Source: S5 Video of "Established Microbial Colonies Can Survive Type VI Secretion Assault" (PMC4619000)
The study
The authors use simulations and live-culture competitions to examine the type VI secretion system (T6S), a contact-dependent injection weapon, in bacteria growing side by side. The attacker is T6S+ Vibrio cholerae 2740-80; the target is T6S-sensitive Escherichia coli MG1655.

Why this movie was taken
It is the time-lapse of the plate competition assay. Both cultures, at OD600 0.5, were mixed 1:1, serially diluted, and spotted (5 µl) on LB agar with IPTG and X-Gal at 37°C. E. coli is LacZ+ and can turn X-Gal blue-green; V. cholerae is LacZ- and cannot. Images were taken on a white light transilluminator. Eight panels show different starting dilutions, labelled below each: top row 1:1 (undiluted), 1:3^5, 1:3^6, 1:3^7; bottom row 1:3^8, 1:3^9, 1:3^10, 1:3^11, left to right. Both species are diluted equally. One frame every 10 min; the printed clock (h:min) runs from 00:00 to 24:00. Scale bar 1 mm.

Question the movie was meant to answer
How do the growth of the spots and the distribution of the two species in them change over a day, and does this depend on starting density?

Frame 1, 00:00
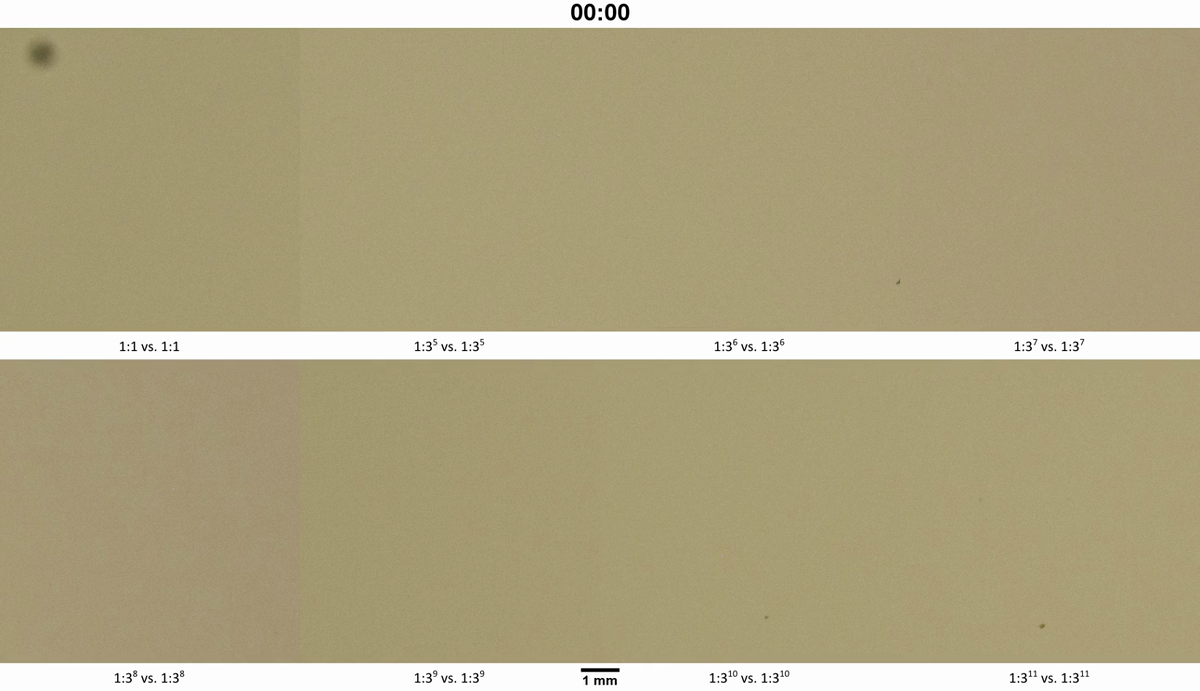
Two species are about to compete for the same agar surface. Vibrio cholerae 2740-80 carries a T6S, a contractile sheath that drives an effector-loaded Hcp tube into whatever cell it touches. E. coli MG1655 lacks the matching immunity proteins, so a hit can kill it. Because the weapon reaches only adjacent cells, killing should depend on how often the two species touch. E. coli also reports its own position: IPTG induces β-galactosidase, which cleaves X-Gal into an insoluble dye that stays near where it forms. The dye can outlast its maker, so it records past as well as living E. coli.

Dilution changes spacing but not the species ratio. From the OD, I estimate about a million or more cells in the undiluted spot, only micrometres apart, but perhaps ten at 1:3^11, separated by a millimetre or so. Dense neighbours can fight almost at once; sparse founders must first grow into clonal microcolonies, which should confine contact to their borders and shelter E. coli inside.

At 00:00, all eight panels show bare agar, with neither visible growth nor X-Gal product. The cells are presumably present but too few and thin to absorb light. Killing could already be under way in the undiluted spot, but this frame cannot show it.

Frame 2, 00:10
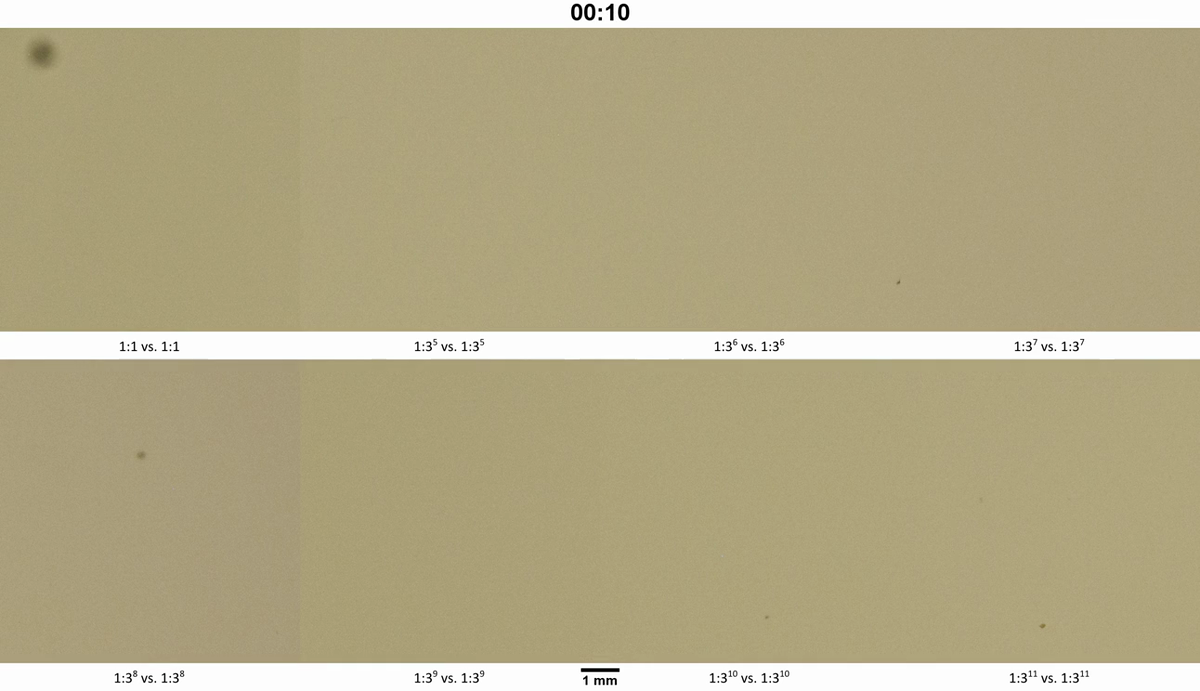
Neither species has visibly changed after ten minutes: all eight spots remain bare, with no cell layer and no X-Gal product. That is expected, because ten minutes is at most about half a doubling for either species on LB at 37°C, and cells just moved from liquid to agar probably spend some of it adjusting. The single small speck that appears in the 1:3^8 spot is too large and too sudden to be a colony grown from one cell.

The blank undiluted spot says nothing yet about who is winning. In other work, a T6S sheath contracts within milliseconds and reassembles within minutes, so V. cholerae could already have fired at touching E. coli here. At the sparse end, most founders probably have no neighbour to hit. E. coli must also build up β-galactosidase and then enough dye to see, so its reporter will lag behind its growth.

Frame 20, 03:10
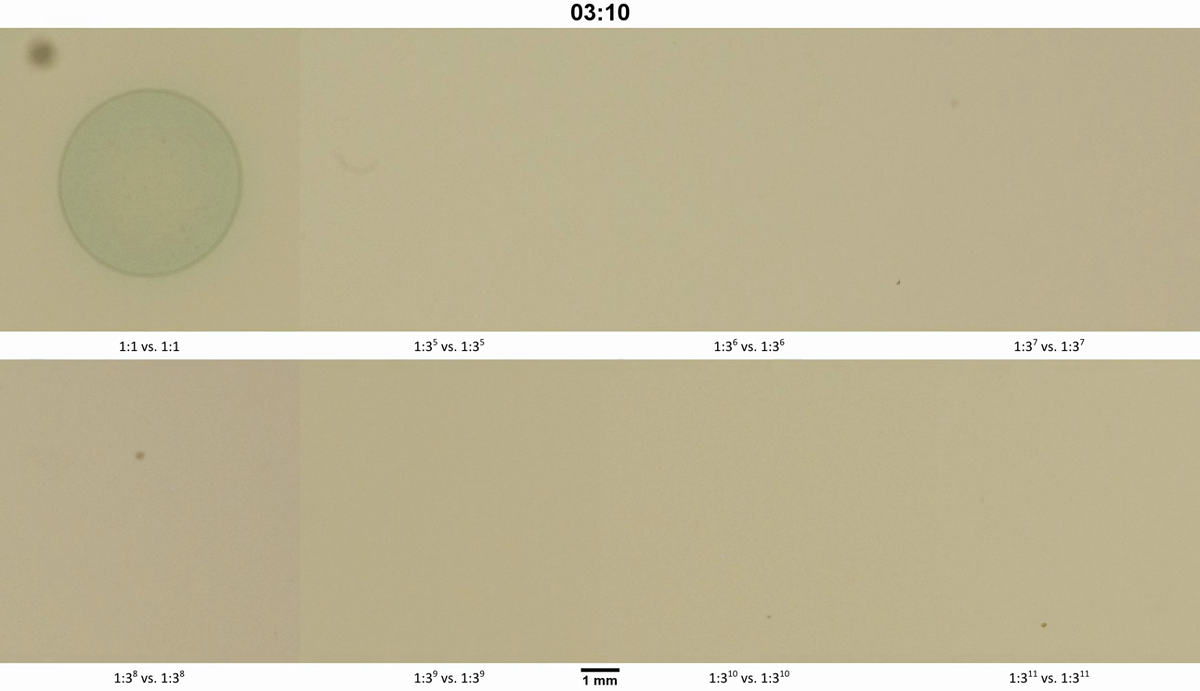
In the undiluted spot, the packed founders have grown into a light-absorbing layer, and E. coli in it has made enough β-galactosidase to turn over X-Gal. A faint outline at about 01:10 sharpens by 01:40, then dye builds through 03:10. The spot stays about 4.8 mm wide, so cells are filling the drop's footprint rather than spreading. The dense rim probably reflects cells carried to the edge as the drop dried.

From about 02:00 the centre makes less dye than the surrounding band. By 03:10 its dye signal is little more than half the band's, whereas absorbance dominated by cell mass is only about a fifth lower. Thinner growth alone therefore does not explain the pale centre; E. coli itself is probably scarcer or less active there, perhaps because V. cholerae is killing it faster. Nor does dye elsewhere mean E. coli is winning, since enzyme spilled from lysed cells could also cleave X-Gal.

The diluted spots show no convincing growth; the faint crescent at 1:3^5 appears suddenly and then stays unchanged. Making up a 243-fold deficit takes about eight doublings, roughly three hours more at typical rates.

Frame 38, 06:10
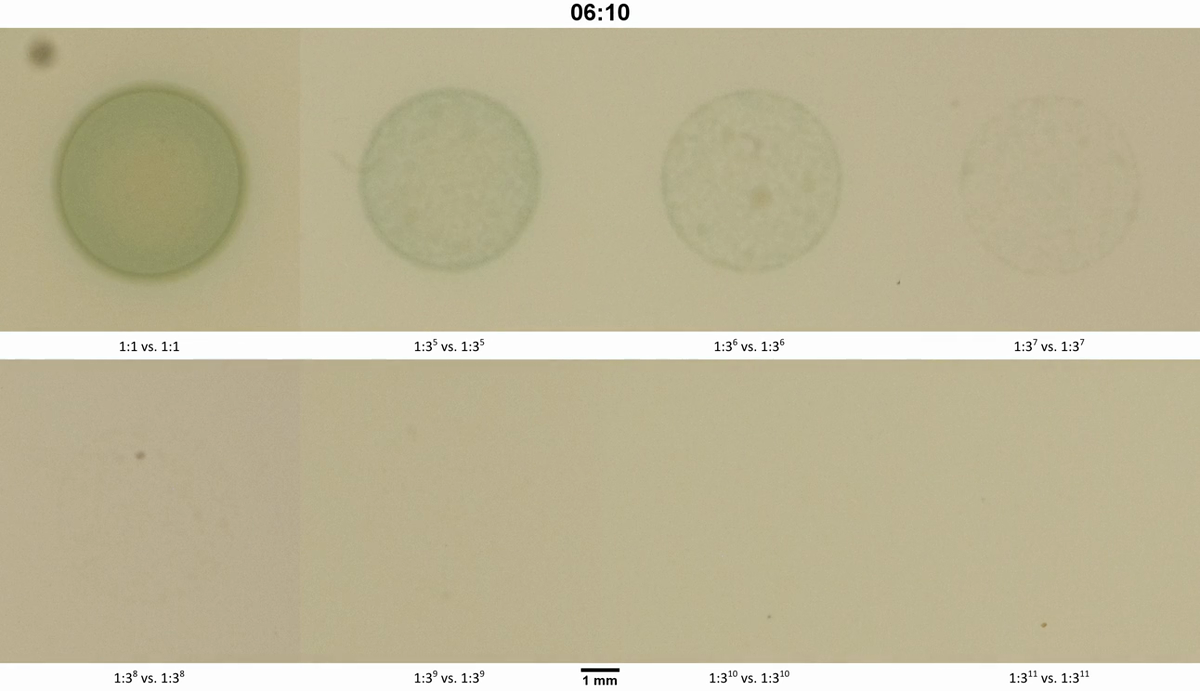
Dilution delays the spots by the time both species need to regrow. The 1:3^5 spot emerges faintly at 04:30–04:40, 1:3^6 at 05:10 and 1:3^7 at about 05:50, with only a hint of 1:3^8. About 40 minutes per threefold step implies a population doubling of roughly 25 minutes.

In the undiluted spot, the two species now look unevenly distributed. The centre grows darker than the agar but tan, with little X-Gal product, while a dyed band surrounds it. The centre is only about a tenth less absorbing than the band, so it does not simply hold fewer cells: V. cholerae probably dominates there, having killed E. coli early, although the dye cannot count survivors. From about 05:10, the rim pushes slightly past the drop's footprint, where fresh nutrients favour growth. A faint dyed halo also reaches into the agar beyond the cells, so some product, its soluble intermediate or released enzyme probably diffuses before the dye settles.

E. coli clearly makes dye in the 1:3^5 and 1:3^6 spots. Their mottling, coarser at 1:3^6, fits clonal patches growing from more widely spaced founders, but it is too early to tell which species will hold them.

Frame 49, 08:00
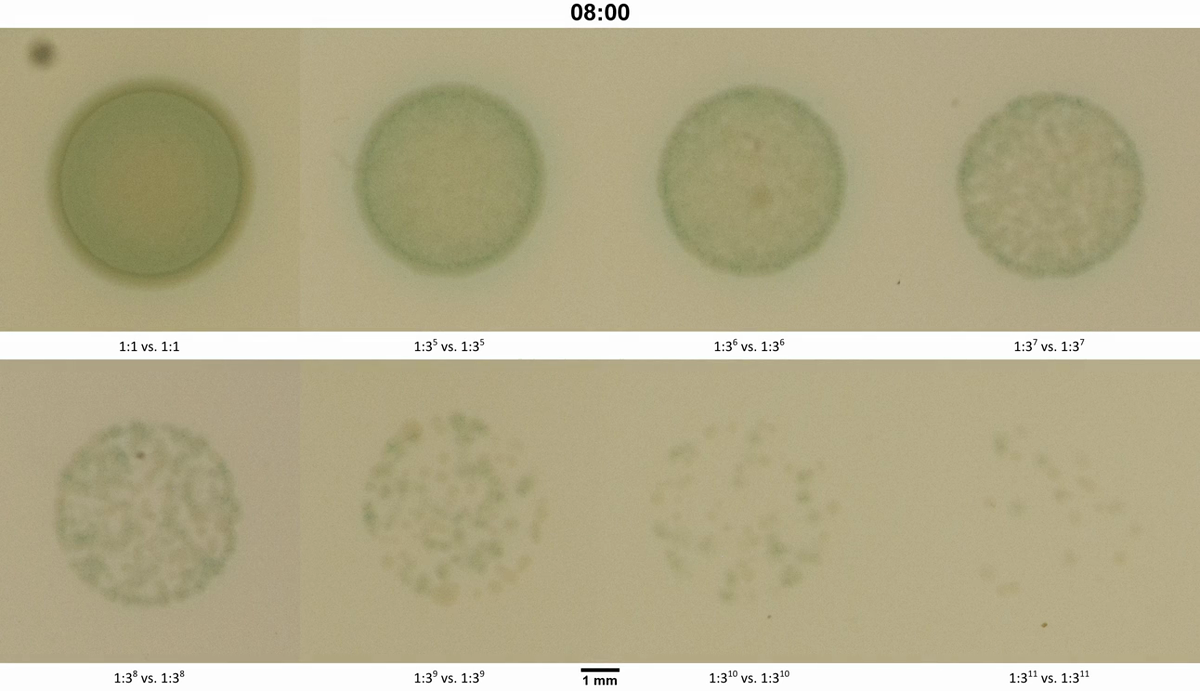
Sparse founders of both species have now grown into visible colonies, largely separated by bare agar. Growth becomes clear at 1:3^8 by 06:30–06:50, at 1:3^9 around 07:00 and at the two sparsest dilutions around 07:20, keeping roughly the earlier dilution delay. Dyed E. coli and tan, probably V. cholerae, colonies coexist from 1:3^9 to 1:3^11; about twenty stand at 1:3^11, roughly half of each kind, so both species founded colonies in near their mixed ratio and in about twice the estimated number. Without contact, T6S has no target, so E. coli can build up numbers. At 1:3^8 and 1:3^7, patches are merging into a mesh, creating borders where killing can start.

The 1:3^5 and 1:3^6 spots fill in and lose much of their mottling, with dye strongest toward their edges. V. cholerae may be gaining their tan interiors, though low oxygen in thick growth could also limit dye formation. In the undiluted spot, a thin, browner fringe now extends past the drop's footprint. V. cholerae may lead the expansion there, but the fringe is only slightly less dyed for its thickness than the disc, and not as undyed as lone tan colonies.

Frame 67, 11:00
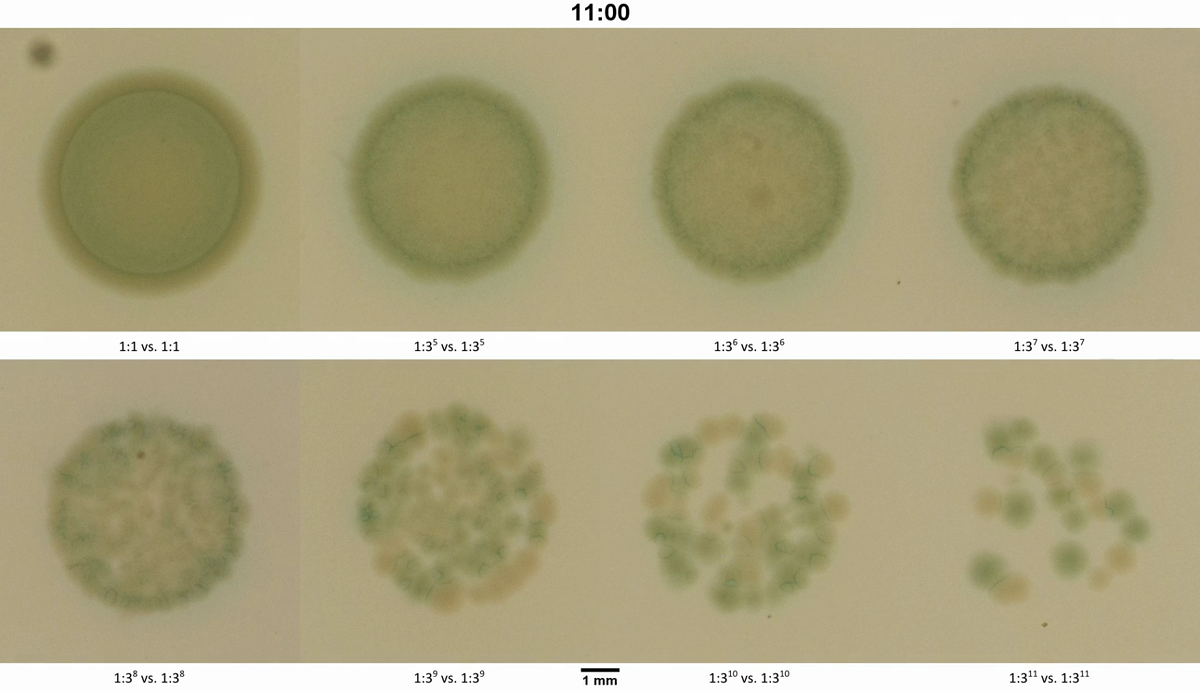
In the sparsest spots, both species have expanded into neighbouring colonies, so T6S now has targets, but only along shared borders. At 1:3^11, colonies grow from small dots to as much as about 1 mm across, and dyed E. coli colonies stay intact even beside tan V. cholerae. Bulk E. coli probably lies beyond the reach of the weapon, protected by its own outer layers.

From about 08:20 to 09:00, sharp arcs of dye appear at 1:3^8 to 1:3^10, and one sharpens inside a dyed clump at 1:3^11. They multiply through 11:00 as colonies meet. In the sparsest spot, lines form where dyed and tan neighbours touch, including one isolated pair by about 10:00, while the seam between two touching dyed colonies stays blank. V. cholerae may be lysing E. coli at these borders, spilling β-galactosidase onto X-Gal; in other work, colicin-killed E. coli releases active enzyme (PMC11896792). Arcs inside dyed clumps could mark hidden V. cholerae founders or have another cause.

At 1:3^7, and partly at 1:3^8, the mesh closes into a tanner interior with a dyed rim, resembling the denser spots. V. cholerae probably gained ground, although overgrowth can also mask old dye. In the undiluted spot, the fringe widens from about 0.3 to 0.5 mm around an unmoving dyed footprint. It carries less dye than the disc but more than lone tan colonies, partly because it grows over dye already in the agar, so V. cholerae leading there is likely rather than certain.

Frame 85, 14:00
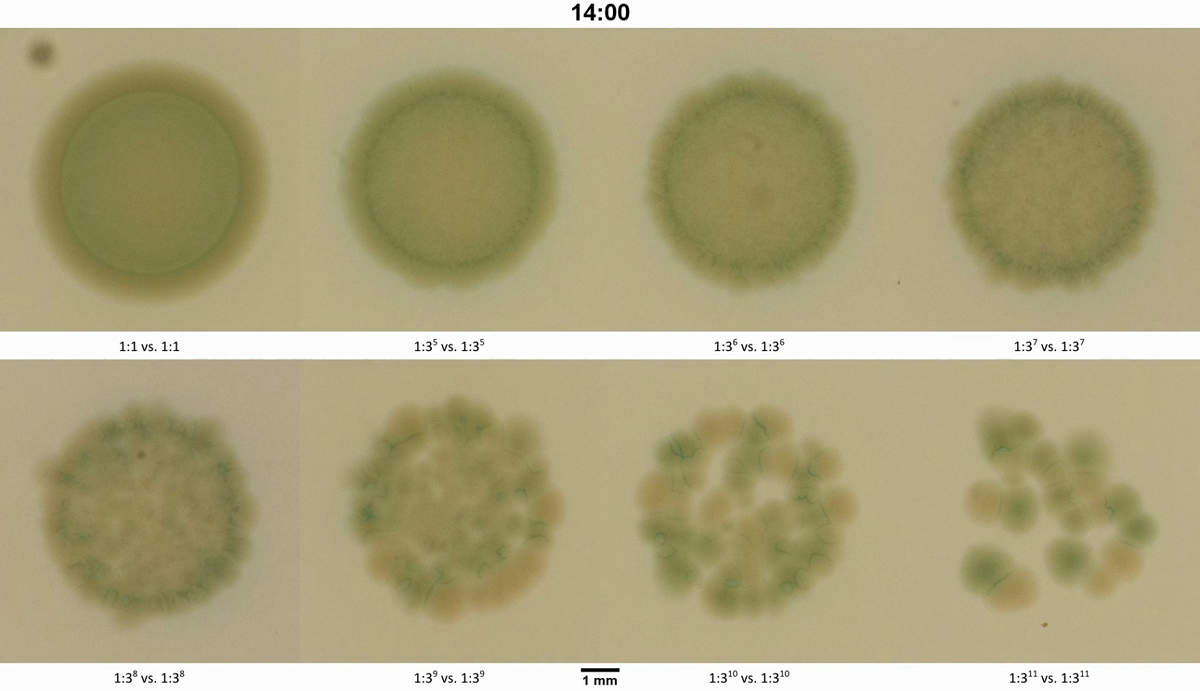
V. cholerae and E. coli are meeting along more borders, and dye keeps concentrating where they do. In the sparsest spot, the line between the isolated dyed and tan colonies strengthens, and new ones sharpen at two other dyed–tan contacts. Touching dyed colonies, and touching tan colonies, form no such line. This fits V. cholerae lysing E. coli at mixed borders and releasing β-galactosidase, rather than dye gathering in any seam. Yet both colonies of the isolated pair enlarge and the E. coli colony stays whole, so any killing remains shallow. In simulations and in Acinetobacter attacking E. coli, dead cells at the border form a barrier to further attack (PMC7274471); that may be happening here.

Both species now expand mostly outward from exposed edges, which suggests that crowding and nutrient depletion have slowed growth inside. The undiluted spot widens from about 5.8 to 6.2 mm while its dyed footprint stays put. The 1:3^5 and 1:3^6 spots now also carry a paler fringe outside their dyed rim, scalloped at 1:3^6. Its dye content relative to its thickness is close to that of the spot inside, with dye already in the agar beneath it, so its colour cannot say which species leads. At 1:3^7 and 1:3^8 the margin breaks into lobes, some tan, as if fewer founder lineages share the front.

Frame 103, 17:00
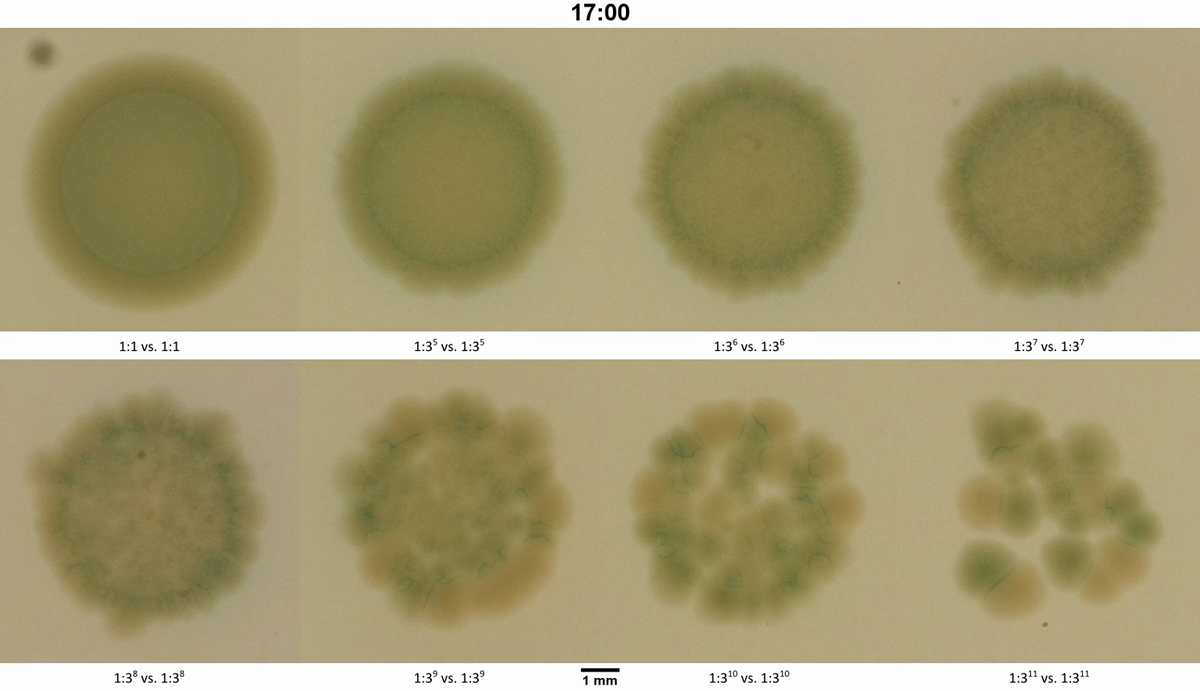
Both species are now locked in place where they already meet and gain ground mainly at free edges. In the sparsest spot, the isolated pair of touching E. coli and tan, probably V. cholerae, colonies enlarge on their outer sides, but the dye line between them does not shift measurably. Insoluble dye cannot move with a shifting border, yet continued invasion should leave new dye deeper in the E. coli colony, and none is evident. The killing front has probably stalled, because survivors sit behind dead cells or because crowded, starving cells barely grow or fire. Where another dyed and tan colony have only just met, a new faint line forms from about 15:30, so V. cholerae can probably still lyse E. coli at a fresh border.

The undiluted spot widens by about another 0.4 mm, as fast as before, so its edge still finds nutrients. Its dyed disc does not spread, so E. coli there shows no sign of recovery. At 1:3^7 and 1:3^8, scalloped lobes lengthen with streaks of dye between or within them, suggesting E. coli persists in or beside some sectors. At 1:3^9, remaining gaps fill and tan sectors bulge outward, making V. cholerae's gain there mostly new territory rather than captured colonies.

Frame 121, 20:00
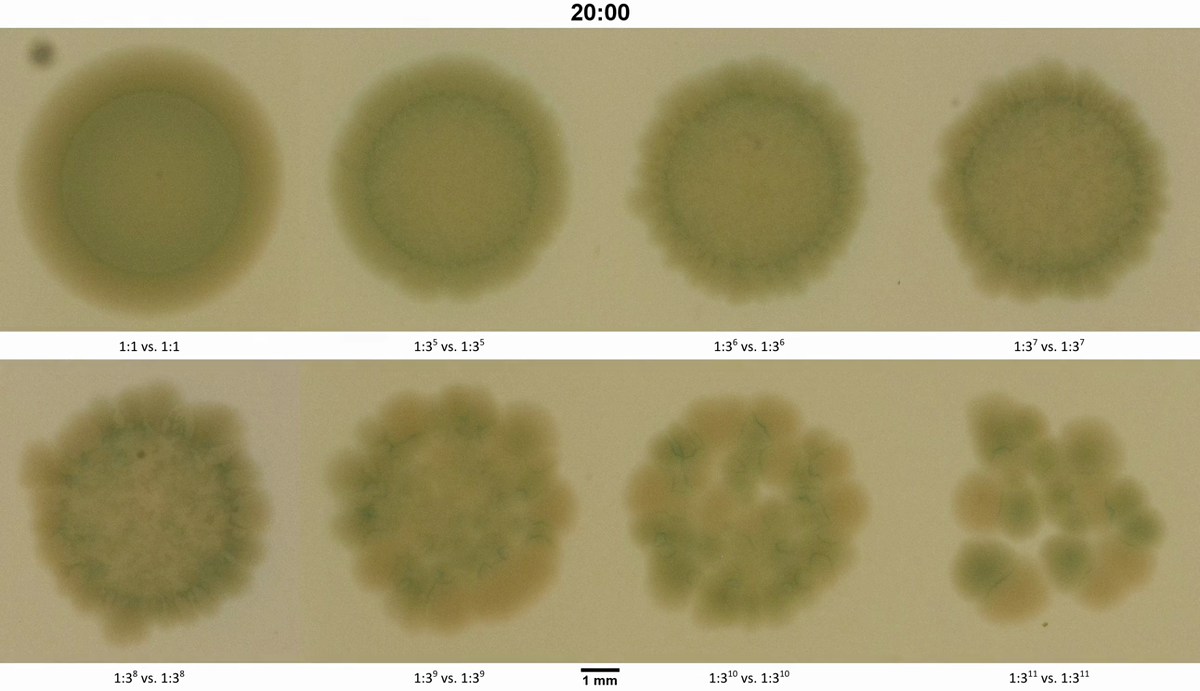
Growth is now almost entirely at the outer edges, and starting density barely affects its pace. Most spots widen by about 0.25–0.4 mm, dense or sparse, so nutrients at the margin probably set the speed of advance, while the earlier fighting set who occupies it. The undiluted spot reaches about 6.9 mm behind a smooth fringe, and its dyed disc still does not spread.

At 1:3^8 and 1:3^9, broad lobes push outward beyond the dye streaks, which stay behind as a record of earlier E. coli activity or lysis. In the sparsest spot, dyed E. coli colonies still advance by about 0.1 mm at free edges, stronger evidence than dye alone that they contain living cells. Their new margins hold less dye than their cores, probably because young E. coli lags in making dye or X-Gal is running low. A pale fringe alone is therefore weak evidence for V. cholerae; the tan colonies, undyed to their centres, are better. Those tan colonies advance somewhat faster, by about 0.16 mm. Their established border with E. coli stays put, so the killing front still looks stalled. The central gap shrinks by about a third, so cells facing inward have not run out of nutrients.

